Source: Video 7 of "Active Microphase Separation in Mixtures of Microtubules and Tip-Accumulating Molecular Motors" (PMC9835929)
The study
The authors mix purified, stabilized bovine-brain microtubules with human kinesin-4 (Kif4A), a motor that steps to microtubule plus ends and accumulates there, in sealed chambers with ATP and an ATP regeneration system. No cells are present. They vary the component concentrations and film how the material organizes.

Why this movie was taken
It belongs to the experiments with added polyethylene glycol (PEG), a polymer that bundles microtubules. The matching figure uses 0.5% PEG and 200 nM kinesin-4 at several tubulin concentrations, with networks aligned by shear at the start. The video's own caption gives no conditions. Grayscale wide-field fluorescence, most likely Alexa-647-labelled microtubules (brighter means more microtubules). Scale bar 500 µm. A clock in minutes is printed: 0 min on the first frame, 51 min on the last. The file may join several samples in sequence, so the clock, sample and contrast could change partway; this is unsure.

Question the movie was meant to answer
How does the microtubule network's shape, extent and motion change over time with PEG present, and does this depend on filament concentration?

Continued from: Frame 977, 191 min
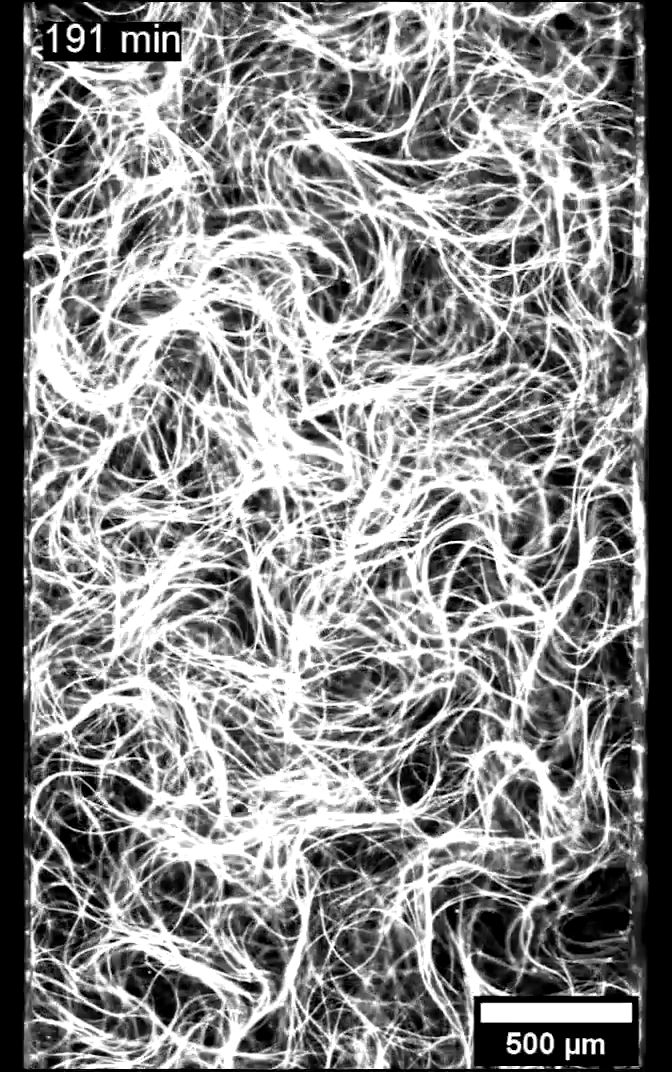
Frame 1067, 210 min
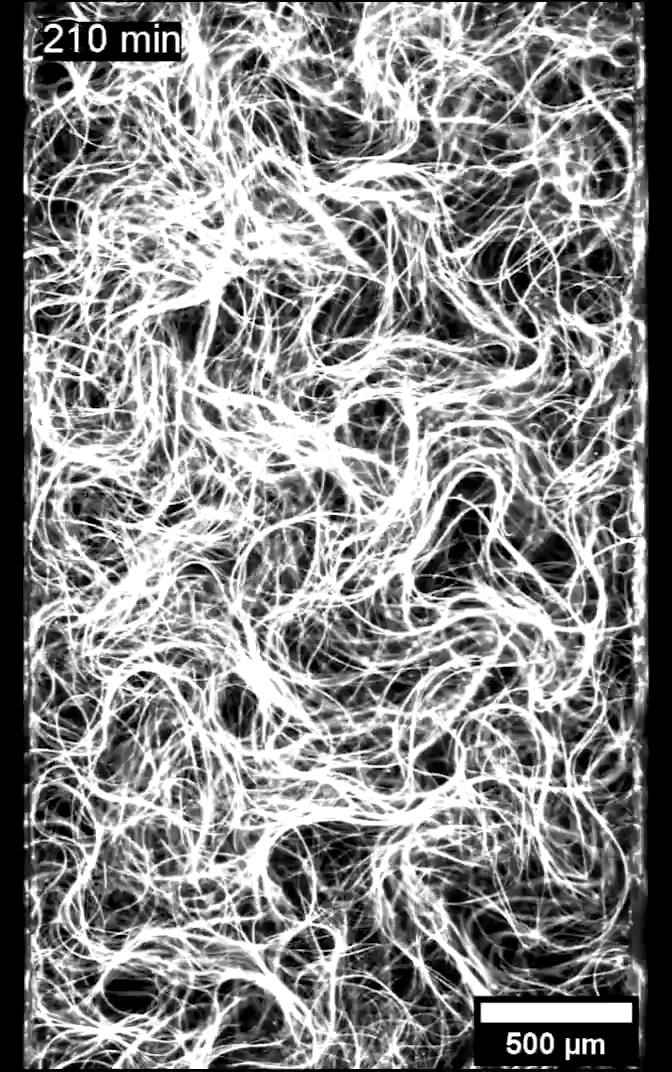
The motors keep extending and buckling bundles at three and a half hours, so usable ATP remains. Right of centre, a broad arch rises and tightens between about 195 and 210 min into a steep, narrow-crested fold over a filament-poor pocket, as expected if sliding lengthens a bundle held at its flanks, although neighbours could also squeeze it.

The S-shaped bundle in the upper left comes apart unevenly. Its lower bend frays into thin strands by about 198 to 201 min, probably as curvature overcomes PEG cohesion, while its upper crest becomes a dense junction from which strands fan out. That junction is still present at 210 min, as a short thick spine with a gap opened beneath it. Plus-end clustering could hold it together, but so could PEG zipping of the old crest, and no broad inward flow follows.

The arch near the lower right wall disperses by about 204 min, and fine strands partly refill the nearby pocket. Both walls remain reached, supporting local redistribution over global contraction.

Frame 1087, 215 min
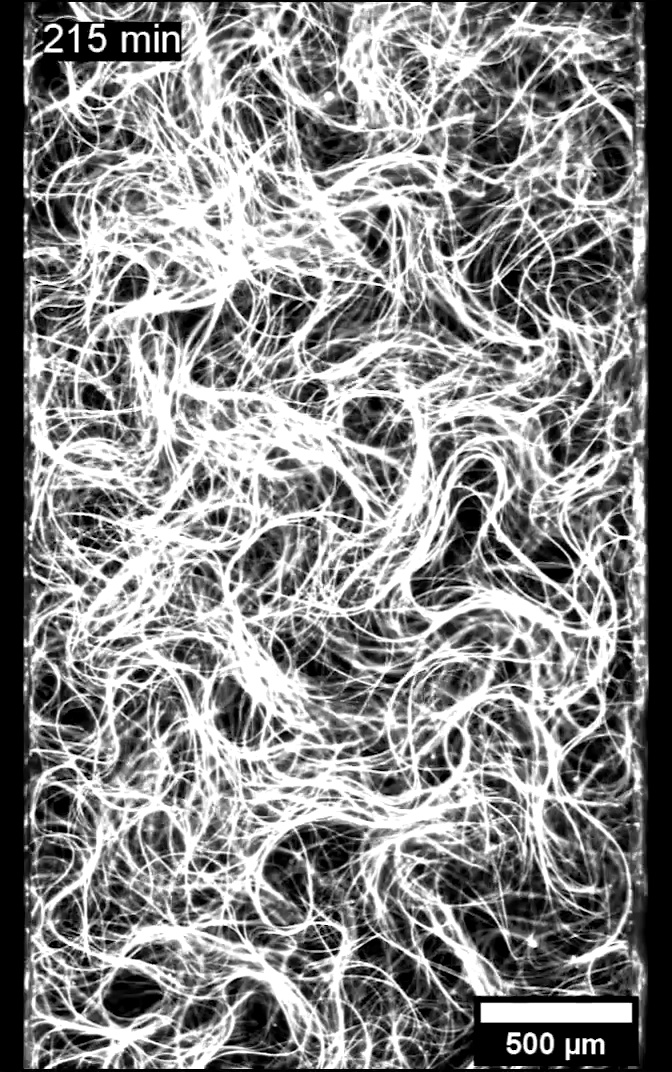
The network still extends and bends, so ATP remains usable, but it now remodels gently enough that most major bundles can be followed across these 5 min. Bundles move at only about 4 to 5 µm per minute, roughly a fifth of their speed at the start, so the slowing is general and not just a matter of one hemmed-in fold. Motor wear, falling ATP or motors held at plus ends could each cause it; the bundles are no broader than before, which argues against simple stiffening. The steep fold right of centre keeps its identity while its crest advances only some tens of micrometres and its limbs draw together, narrowing the filament-poor pocket.

Below the fold, loosely spread strands gather into a thick, arched bundle, probably zipped together by PEG attraction as sliding and squeezing bring them alongside. Left of centre, the opposite happens: a compact slanted bundle frays into separate strands. The upper-left junction and its short spine survive without drawing in their surroundings, so a local plus-end cluster remains possible. Both walls are still reached, with no global contraction.

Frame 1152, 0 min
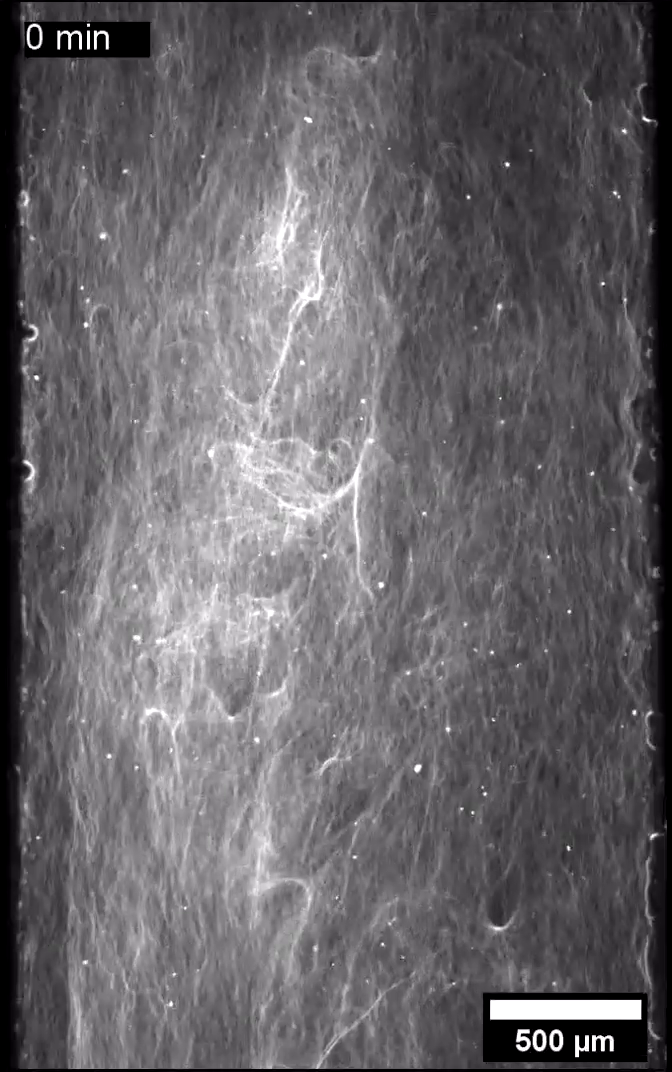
A new sample begins here, labelled 10 µM microtubules against 13 µM for the first, so the change from 215 min compares two preparations and is not one network relaxing. This network is near its starting state: fine filaments and thin bundles form a nearly continuous sheet between both walls, mostly aligned along the chamber, as shear during loading would produce. That order had already been lost when the first sample's clock started, either because its motors acted sooner or because it was loaded differently.

Left of centre, a few thick bundles are bent, looped and tangled across the aligned background. They could be early buckling, but their patchiness suggests clumps bundled by PEG and folded during loading. The small curled edges along the walls may be trapped debris or local detachment. No asters or contraction are evident.

If sliding dominates, the aligned filaments should buckle; if plus-end clustering dominates, they should draw inward. Concentration dependence can now be explored across a modest step from 13 to 10 µM, although differing contrast prevents comparing density by brightness.

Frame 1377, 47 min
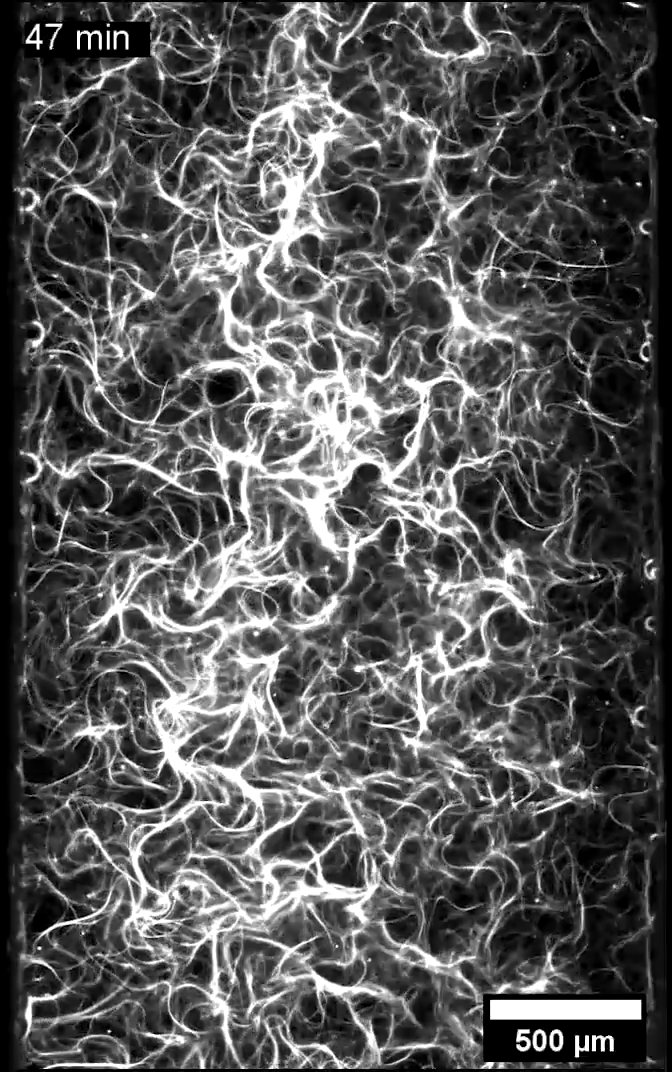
The aligned network buckles almost as a whole and then becomes a disordered bundle mesh, which fits the prediction that sliding drives the early response. By about 3 min, evenly spaced bands roughly 0.14 mm apart cross the original alignment; they strengthen steeply until about 8 to 10 min while keeping that spacing. They appear even far from the initial tangles, so an intrinsic instability is likelier than loading folds. Kinesin-4 probably lengthens bundles that neighbours confine; bends in or out of plane would then line up at a preferred spacing.

By 15 to 24 min the bands break into short, curved bundles as filaments leave the diffuse background, probably gathered by PEG and possibly plus-end clustering. Remodelling is gentler afterwards, the typical bundle speed falling from nearly 6 µm per minute during buckling to 2.4: a dense junction near the centre and an upright bundle beside it remain recognisable from about 24 to 47 min, hinting at longer-lived local clustering. Other junctions loosen, such as one at lower left by 47 min.

Strands still reach both walls, but the zones beside them lose about a third of their signal on the left and half on the right, against less than a tenth in the densest region near the middle, so filaments may already be gathering slowly inward. The curled wall features barely move, favouring fixed debris over detachment.

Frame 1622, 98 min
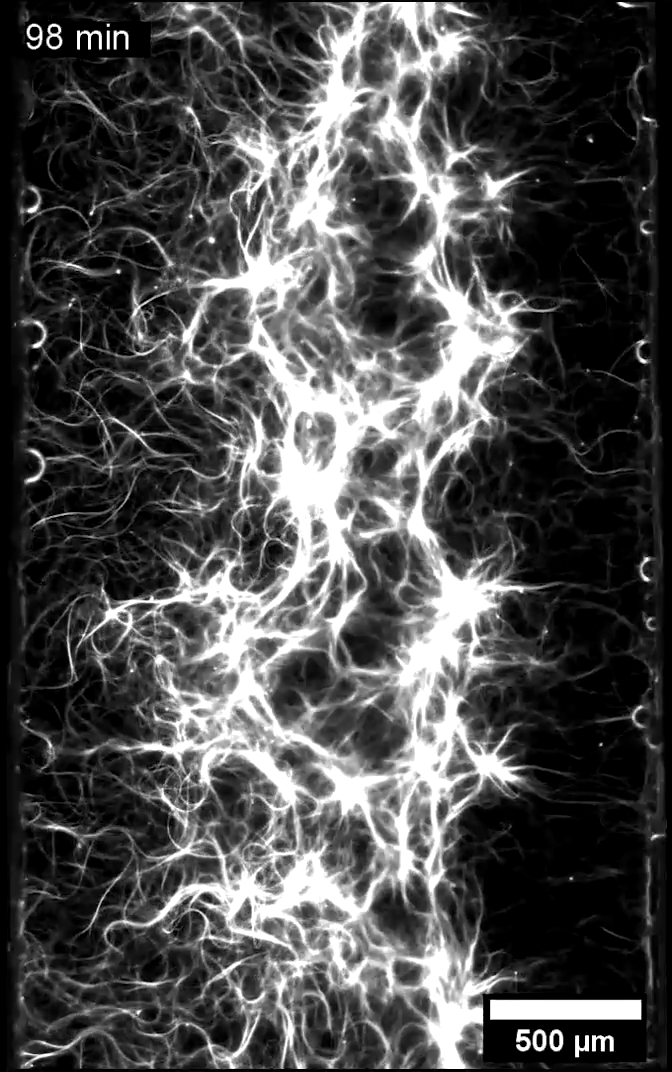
The network now contracts openly, so my either/or prediction was too simple: extension came first, and inward gathering took over. From about 55 to 64 min, lasting star-shaped junctions form right of centre. Their arms probably radiate from plus ends held together by kinesin-4, although the label does not show polarity; in frog egg extracts, clustering of filament ends, there minus ends held by dynein, is proposed to drive whole-network contraction [PMC4764591]. Unlike the 13 µM sample's transient stars, these persist and grow denser, and the one at lower right moves roughly 0.2 mm inward by 98 min.

Filaments drain from both sides, gradually and without a sudden start: the zones beside the left and right walls each lose more than half of their remaining signal between 47 and 98 min, while the middle gains. The right, sparser to begin with, looks clear first, from about 72 min, and bundles between junctions straighten as filament-poor holes widen, suggesting tension. By 81 min the main pattern is a central band of linked asters, which later mostly densifies. Drift alone would not produce these stars and holes. Loosely curved strands still reach the left wall, perhaps because they are weakly connected or stuck to the surface. The contrast with the 13 µM sample suggests that filament concentration matters.

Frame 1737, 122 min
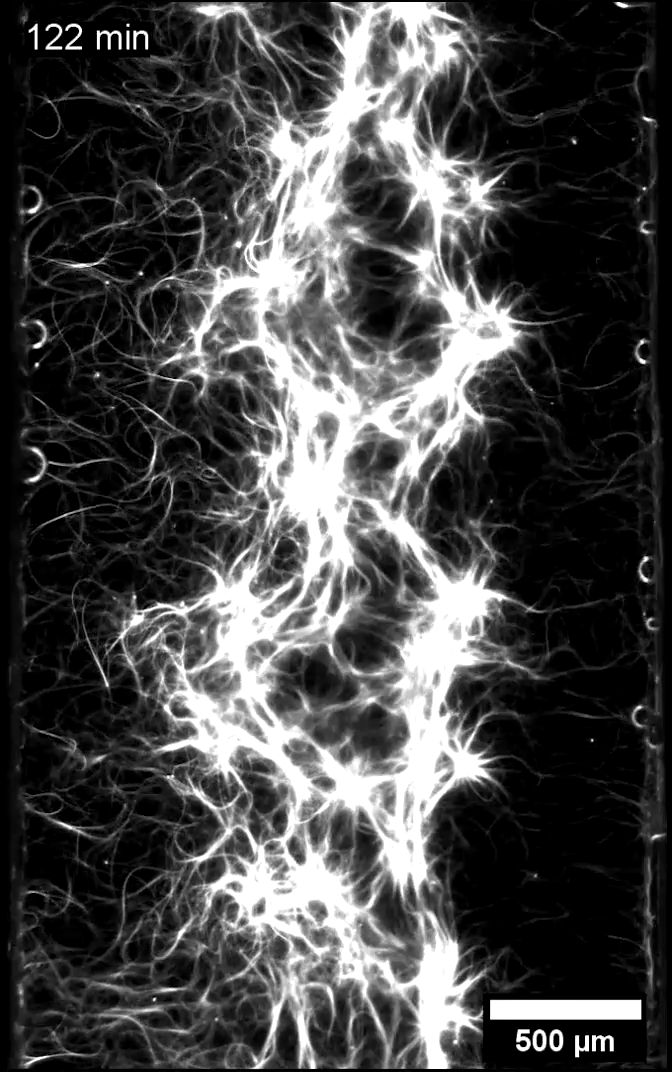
The linked asters keep contracting, and with the right flank already nearly empty, most of the remaining withdrawal now comes from the left, where the signal beside the wall falls by a further 40% or so. In the lower left, a long, wavy bundle and its neighbours are drawn 0.3 to 0.4 mm inward into a compact, star-studded cluster, and the star-tipped arm above it retracts by nearly 0.1 mm. On the opposite flank, the lower right aster moves another 0.08 mm toward the band, while the large aster higher on that side hardly shifts. Kinesin-4 at clustered plus ends probably pulls connected asters together, while PEG zips the bundles between them: parallel cords near that aster merge into a thicker column, and a bundle across the upper holes straightens, as if under tension.

Thin, curved strands remain near the left wall, but the network there is sparser. They are probably too weakly linked to be pulled in, though some may stick to the surface. The main asters and holes persist, so the contracting band is tightening its existing framework rather than turning over. Saturation hides how much mass it has gained.

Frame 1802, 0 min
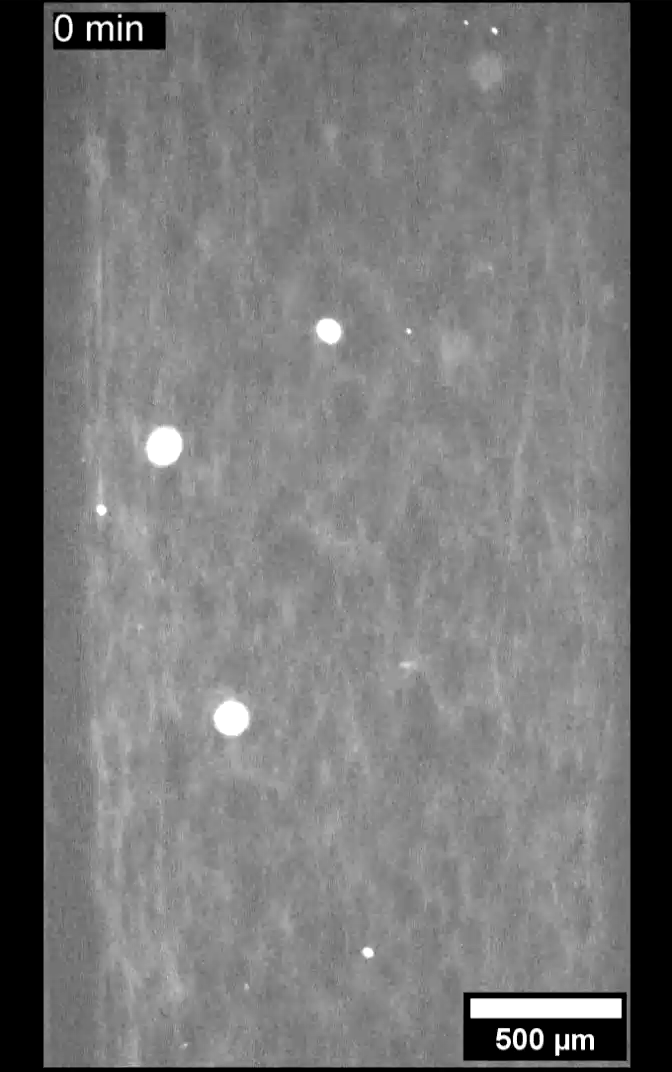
A third sample starts here, labelled 4 µM microtubules, so the 10 µM network's contracted asters have not dissolved; this is a separate, fresh preparation. Its filaments are still spread thinly across most of the chamber, with only faint streaks running along it, as weak shear alignment of fine filaments or thin bundles would give. But both margins already stand about 0.1 mm inside the edges of the view, leaving a network about 1.75 mm wide, and the left margin is slightly denser than the interior. Sideways contraction had therefore probably begun before filming. There are no thick bundles, buckles, asters or filament-poor holes. The smooth, round bright spots lack radiating arms and are probably aggregates or trapped debris, not asters.

The samples run in a descending series, 13, 10 and 4 µM, of which the first stayed extensile and the second contracted late. If sparser filaments confine each other less and share more motors per filament, this network should buckle weakly and contract sooner; if they are too poorly linked, it may form only isolated asters. The different contrast prevents comparing density by brightness.

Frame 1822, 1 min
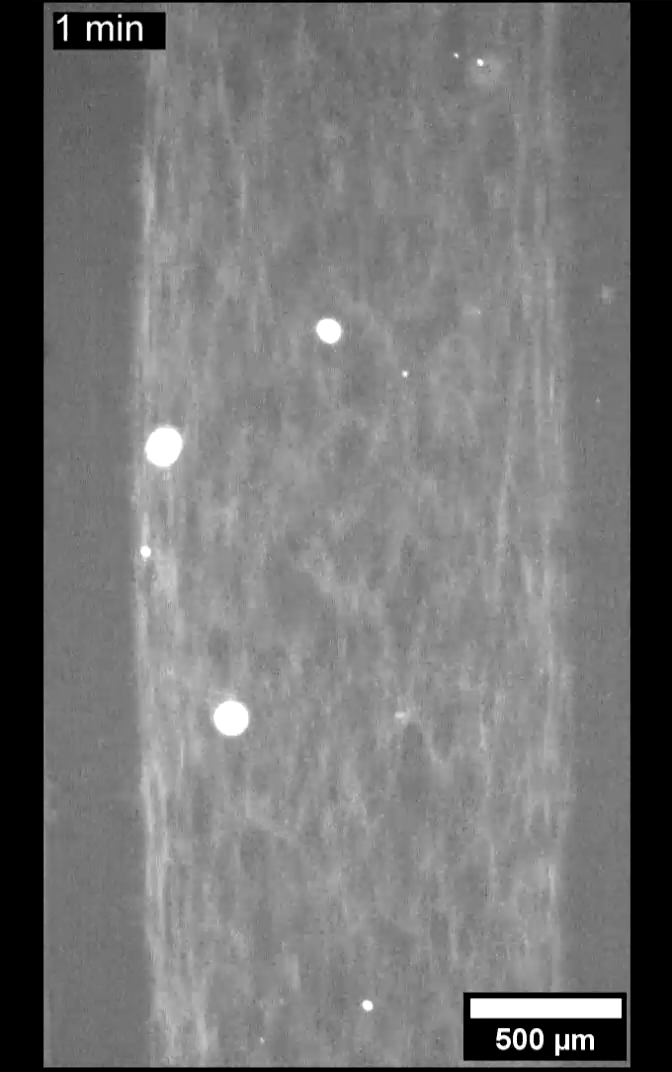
The 4 µM network contracts as soon as filming begins, without first buckling visibly. By the 1 min reading its left margin has moved in by about 0.16 mm and the right by 0.13 mm, so the network narrows from about 1.75 to 1.46 mm, a sixth of its width. Small specks carried by the filaments move inward farther the nearer they lie to the edges, so the whole width is shrinking as one connected sheet. This argues against my isolated-aster alternative. The large round spots stay still, so they are probably stuck to the chamber and rule out stage drift.

Kinesin-4 crosslinking and plus-end gathering could pull filaments together, but PEG attraction alone might also condense them sideways; no asters are visible yet. Filaments accumulate along both margins, which brighten while the interior hardly changes. In frog egg extracts, networks contracting by end clustering also become densest at their edges [PMC4764591], though other inward stresses could do this too.

The network also slides lengthwise by 0.1 to 0.2 mm, probably carried partly by flow. Specks at the lower end move farther than those at the upper end, a stretch of about 2% along the alignment. Kinesin-1 networks bundled by PEG likewise pull in sideways while extending weakly lengthwise [PMC8264947].

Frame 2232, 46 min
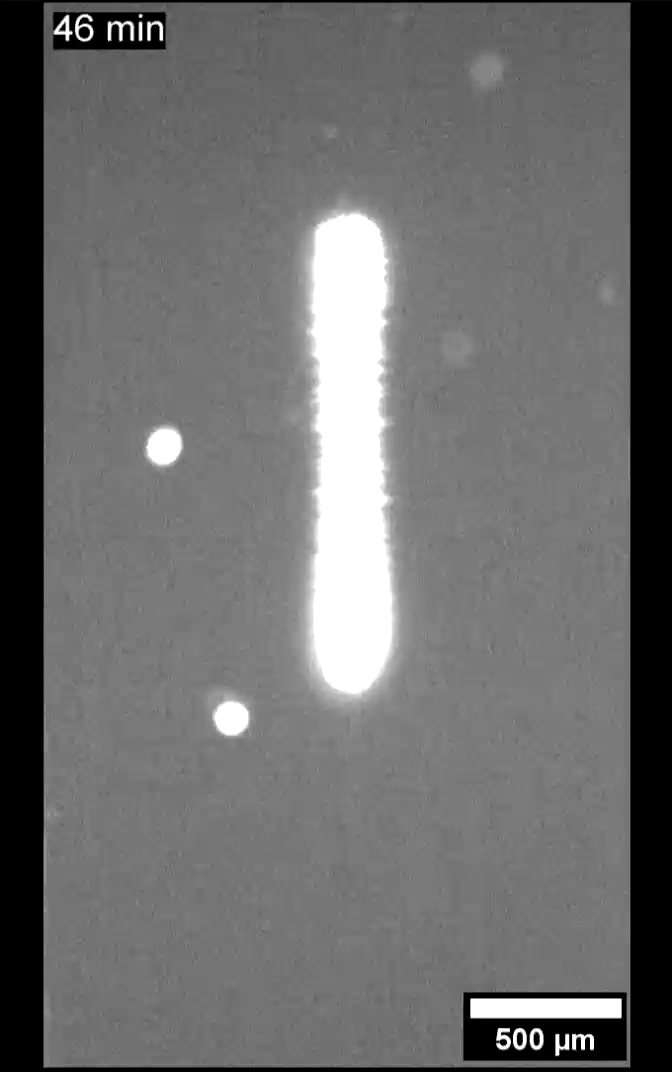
The 4 µM network condenses into one compact body, mainly sideways first and then end to end. It narrows from about 1.46 mm to 0.3 mm by 9 min and to its minimum of 0.15 mm at about 17 to 20 min, without visible buckling. At 9 min its aligned bundles are densest along both margins, so filaments were probably piling up at the inward-moving edges. PEG attraction alone is an unlikely cause: in a kinesin-1 study, PEG networks shrank to 26% of their width in about 8 min with motors but contracted only about 7% without them [PMC8264947].

Lengthwise contraction overlaps with this. Specks along the sheet, spread slightly apart at first, draw about 5% closer between 1 and 5 min. From about 20 min the rod thickens, so shortening was probably well under way while its ends were out of view. The ends appear at about 30 min and retract toward each other while stuck spots stay put. The rod shortens from 2.9 mm at 32 min to 1.6 mm at 46 min, slowing from roughly 0.13 to 0.06 mm per minute, as crowding or weaker motor activity could cause. PEG bundling alone would not readily shorten aligned filaments, so kinesin-4 gathering plus ends is the likelier driver.

Fine tufts bristle from the rod's sides. Filaments may be turning crosswise, plus ends inward, though saturation hides the interior. Early contraction at 4 µM, against delayed contraction at 10 µM and none seen at 13 µM, supports concentration dependence.

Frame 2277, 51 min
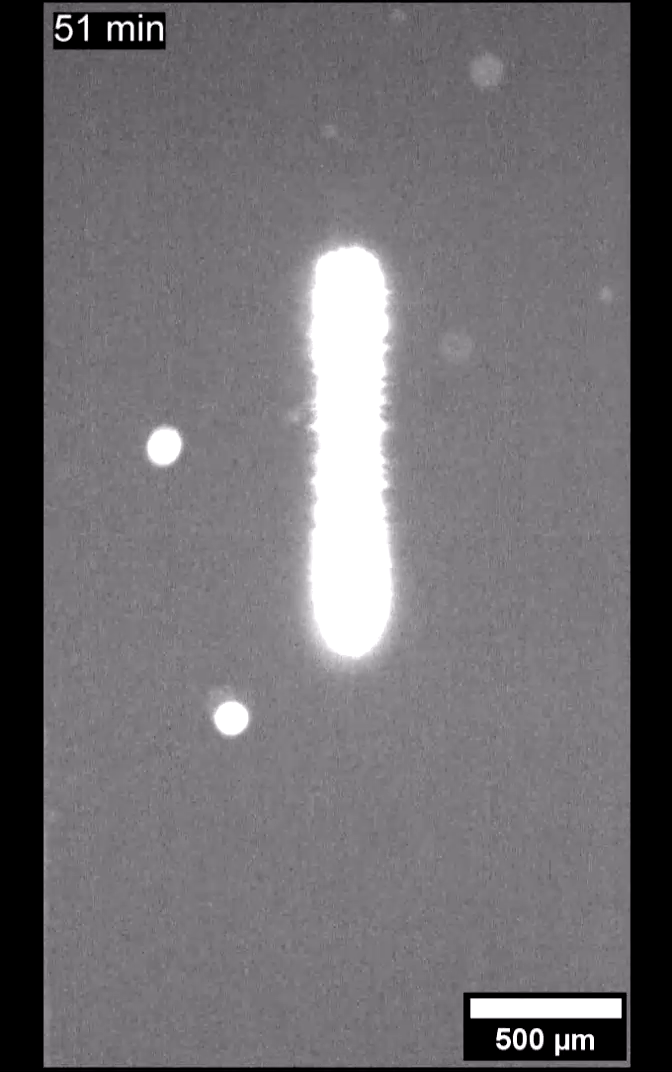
The 4 µM rod keeps contracting end to end, so the motors probably still have usable ATP. Both tips retract almost equally, each by about 0.10 to 0.12 mm, while the stuck spots stay put, so the rod is shortening around its middle rather than drifting. It goes from about 1.6 mm to 1.4 mm, roughly 0.05 mm per minute.

That slower tip speed need not mean tiring motors now. If kinesin-4 gathers filaments all along the rod, a shorter rod naturally has slower tips, so fractional shortening is the fairer measure. It stays at about 3% per minute, as between 41 and 46 min. The real slowdown came earlier, from about 5% per minute at 32 to 37 min, and leaves room for crowding or motor wear.

The rod widens by only about 5% while losing some 14% of its length, so its filaments are probably packing more densely or spreading in depth, which saturation hides. Tufts still fringe the sides, compatible with crosswise filaments, and no extension or buckling returns.

